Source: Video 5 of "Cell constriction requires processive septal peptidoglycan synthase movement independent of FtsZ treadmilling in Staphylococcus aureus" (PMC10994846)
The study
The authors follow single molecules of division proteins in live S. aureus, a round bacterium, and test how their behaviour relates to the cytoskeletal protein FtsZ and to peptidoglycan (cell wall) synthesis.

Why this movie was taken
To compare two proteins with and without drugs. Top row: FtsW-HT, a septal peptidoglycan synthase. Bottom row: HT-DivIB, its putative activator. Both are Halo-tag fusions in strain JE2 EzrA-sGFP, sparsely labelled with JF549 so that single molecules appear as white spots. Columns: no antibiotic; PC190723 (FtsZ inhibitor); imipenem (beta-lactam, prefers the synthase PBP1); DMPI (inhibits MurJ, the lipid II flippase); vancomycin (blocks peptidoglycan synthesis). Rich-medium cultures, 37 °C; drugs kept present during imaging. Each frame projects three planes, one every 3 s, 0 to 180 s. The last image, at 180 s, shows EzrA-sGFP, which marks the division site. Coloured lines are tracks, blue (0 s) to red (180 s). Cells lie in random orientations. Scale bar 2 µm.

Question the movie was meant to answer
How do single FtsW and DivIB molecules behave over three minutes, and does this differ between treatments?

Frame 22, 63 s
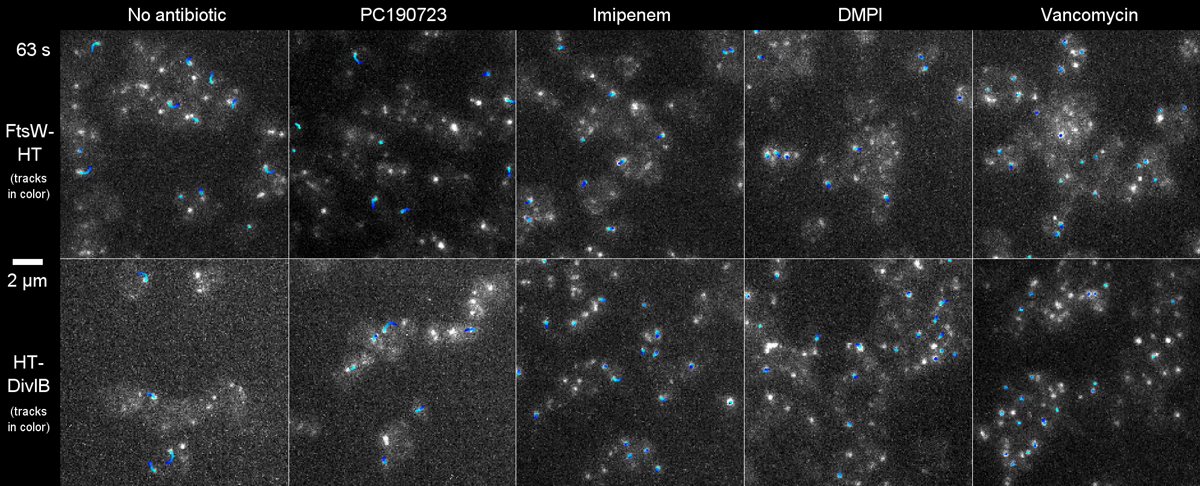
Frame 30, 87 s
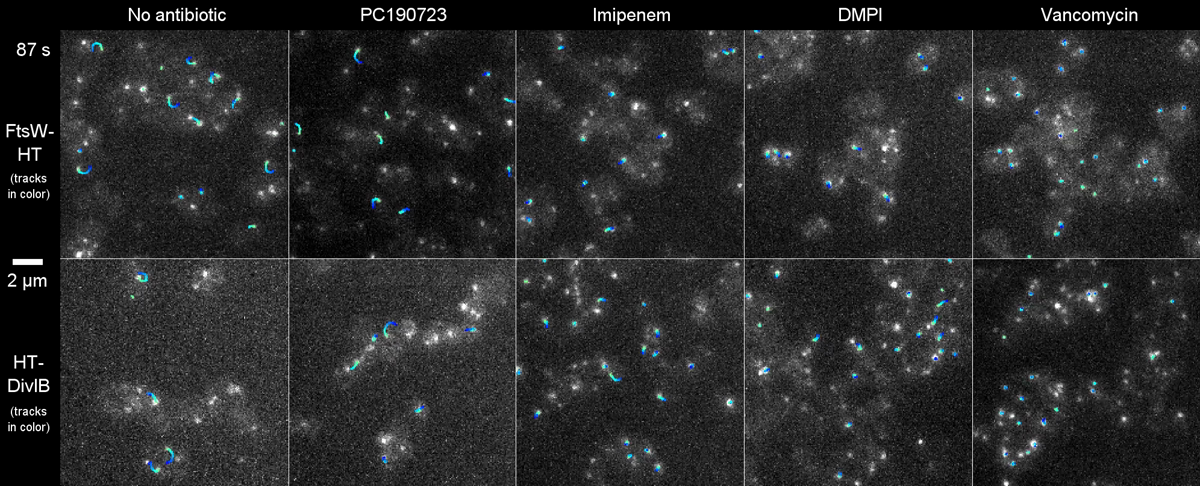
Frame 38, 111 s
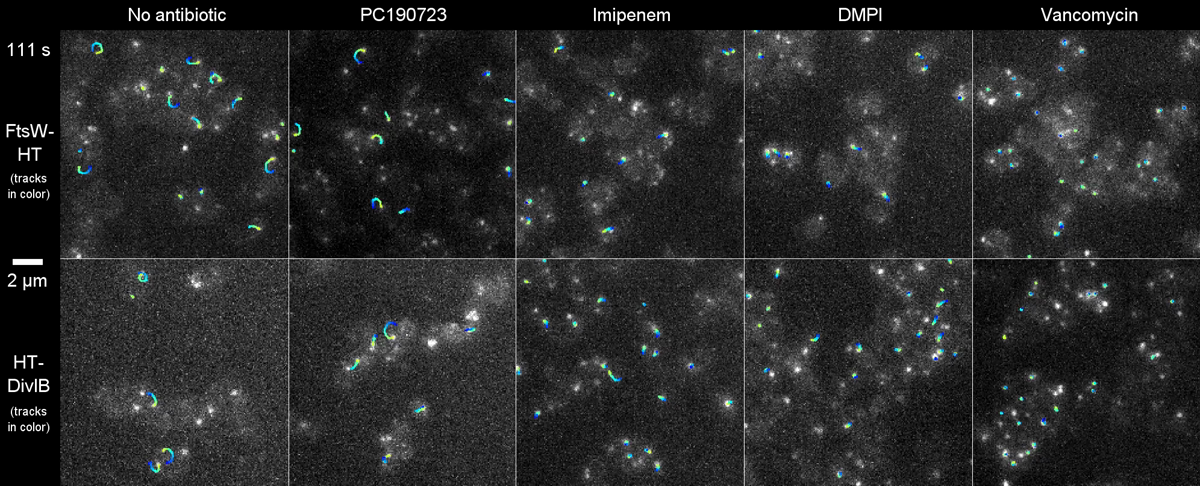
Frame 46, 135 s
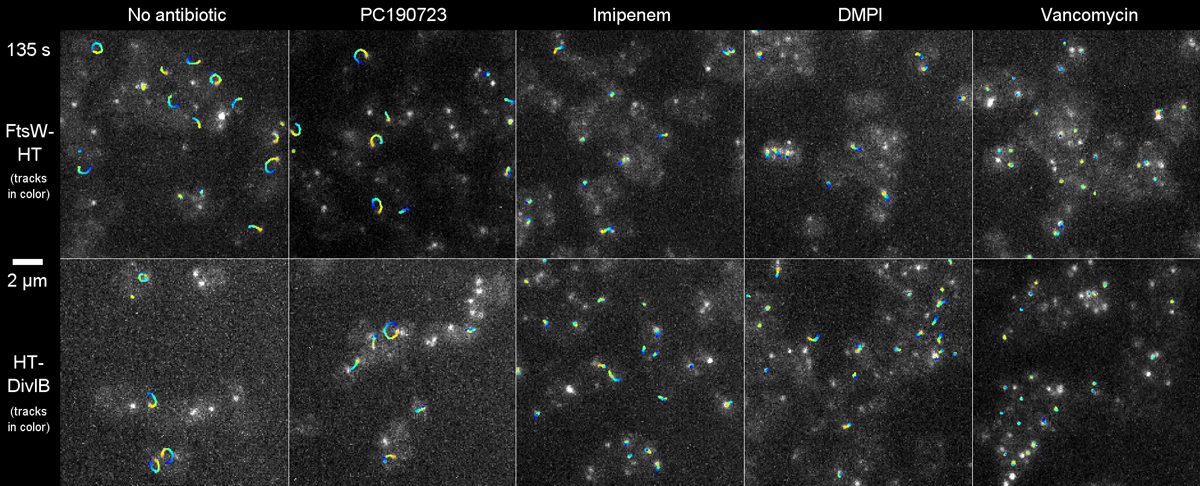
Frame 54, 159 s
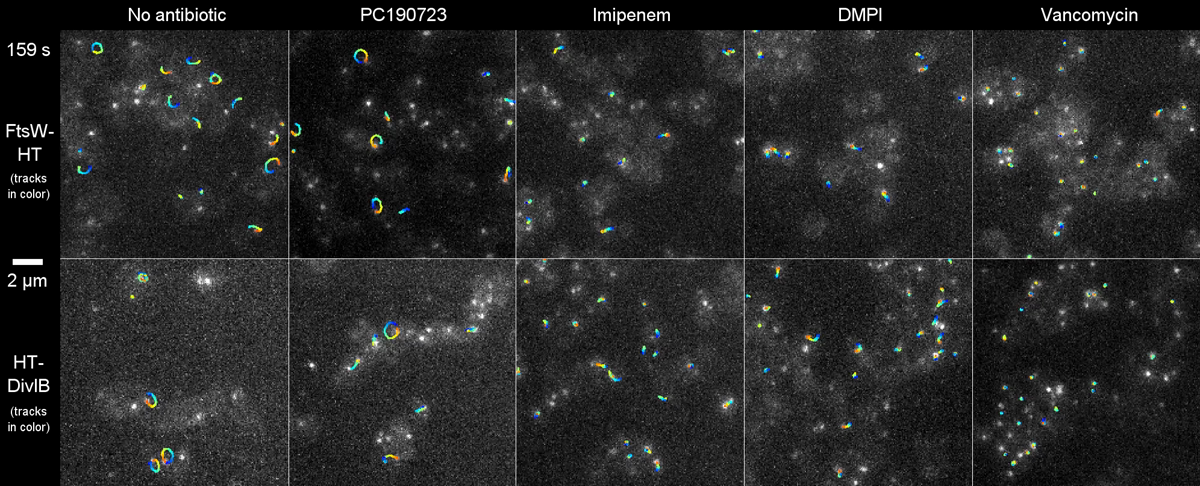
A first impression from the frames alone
Runs of 1.5-2 µm by single molecules far exceed the length of a typical mature S. aureus glycan strand. Seen: single tracks cover roughly 1.5-2 µm without an obvious stop or reversal. Known: mature S. aureus glycan strands are short, mostly tens of disaccharides or fewer at about 1 nm each. Inference: either nascent strands are made very long and cut afterwards by glucosaminidases, or the complex ends and restarts strands many times without leaving its path or losing direction. The second case would need something other than the current strand to hold direction.

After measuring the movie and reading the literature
Long unbroken wall-enzyme runs, already noted by authors
Some single cell-wall-building molecules in dividing S. aureus travel 1.5 micrometres or more around the division ring without an obvious stop (about 7 of 17 untreated tracks here), which is real, but the source paper already reports such runs and already proposes that they make long sugar strands that are cut afterwards.

First, what could not be tested: glycan strand length was not measured, no hydrolase mutant was filmed, and frames are 3 s apart. The movie shows how far molecules travel, not how long a polymer they make.

In a dividing S. aureus cell, FtsW polymerises the glycan strands of the new cross-wall, with PBP1 as crosslinker and DivIB as partner. The first reader noticed runs far longer than a mature strand, and asked whether strands are made long and cut, or restarted many times.

The long runs are real in a minority of FtsW tracks and in the few DivIB tracks. Six of 16 untreated track components (about 7 of 17 tracks) have a projected path over 1.5 µm: 3 of 13 FtsW and 3 of 3 DivIB components. With vancomycin it is 0 of 13, so localisation jitter does not make the loops; the single apparent exceptions under DMPI and imipenem are merged neighbours. Seven untreated tracks unwrapped cleanly, and 6 exceed 1.5 µm. FtsW reached 2.8 µm. The small DivIB loop gave 4.1 µm, but its overlapping laps and high speed make that figure doubtful.

'No stop' is weaker. Against simulated pauses, two of the seven tracks show no pause signature and a third is borderline. Four have residuals or slow windows compatible with a pause of roughly 6-15 s, or with imperfect fitting. Most stops of 3-6 s would be missed. Five other boxed tracks could not be judged. The paper itself shows a fraction of molecules that reverse, and its filter keeps only tracks of at least 30 spots.

Long strands cut afterwards is plausible. Motion slows when synthesis is impaired, and not when FtsZ is blocked, and the literature states that loss of SagB lengthens glycan chains. Quick restarts in the same direction remain open. I put the two at about 0.5 and 0.35.

The central claim is not new. The paper states that molecules can span the entire circumference, about 3 µm, plots such runs, and proposes long glycan strands 'later cleaved by PG hydrolases'. The B. subtilis elongasome paper uses the same link between run and strand length. All that is left is the same-direction restart idea, which I did not find in the passages read and for which these pixels give no positive evidence.

Verdict: length confirmed for the tracks counted; interpretation partly supported and already in the source paper; low interest.

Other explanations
1) Many strands within one run, restarted quickly in the same direction: about 0.35. Single stops of 3-6 s are mostly invisible here, and 4 of 7 tracks allow longer ones. The paper reports that a fraction of molecules reverse and suggests a new strand in the opposite direction, so restarts need not keep direction.
2) Tracks stitched from different molecules: about 0.05. Linking is limited to 125 nm per step with no gaps, contrast persists in 9 of 9; not formally excluded.
3) Path made by jitter or drift: about 0.02. Vancomycin 0 of 13 over 600 nm in the same movie; Fig. S11 shows static kymographs.
4) Carriage by FtsZ treadmilling: about 0.02. Loops persist in PC190723 (5 of 16 components over 1.5 µm), and speeds are unchanged.
Remaining 0.06: something else, including handover between synthases.
Selection bias applies under every reading: only tracks of 30 or more spots were kept, so long runs are over-represented.

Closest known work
Nearest: PMC10994846 (source, opened in passages): same movie, run length and main interpretation. Left as new: only the same-direction restart alternative, as an untested idea.
PMC10994842 (opened by keyword): B. subtilis PBP2B, one processive population driven by synthesis, with immobile and processive states; different organism.
PMC11208587 (opened by keyword): B. subtilis elongasome; run distance taken as likely setting initial strand length, runs end by reversal or pause; same logic, different machine.
PMC9525312 (opened by keyword): E. coli FtsN/FtsWI processive runs; different organism.
PMC8041196 (opened by keyword): states that sagB loss gives longer glycan chains, citing Wheeler 2015 and Chan 2016.
PMC4800868 and PMC4551982 (Chan, Wheeler): tried, not available, not read.
PMC9426605 (opened by keyword): concentric peptidoglycan rings in the S. aureus septum core; compatible with long circumferential strands.
PMC6386697 (opened by keyword): pneumococcal PBP2x:FtsW motion depends on synthesis.

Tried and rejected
Raw head-to-head path length: inflated by jumps to neighbouring tracks (up to 6.4 µm), so replaced by ellipse unwrapping. Nearest-ellipse fits on short or edge-on arcs: unreliable, dropped. Reading time from hue with the standard jet map: colours did not match, so frame-to-frame colour change was used. Imipenem and DMPI tracks over 4 µm: merged neighbours. Jitter, stitching and treadmilling as causes: see rivals. Exact mature strand length: papers not accessible, so it rests on established knowledge.

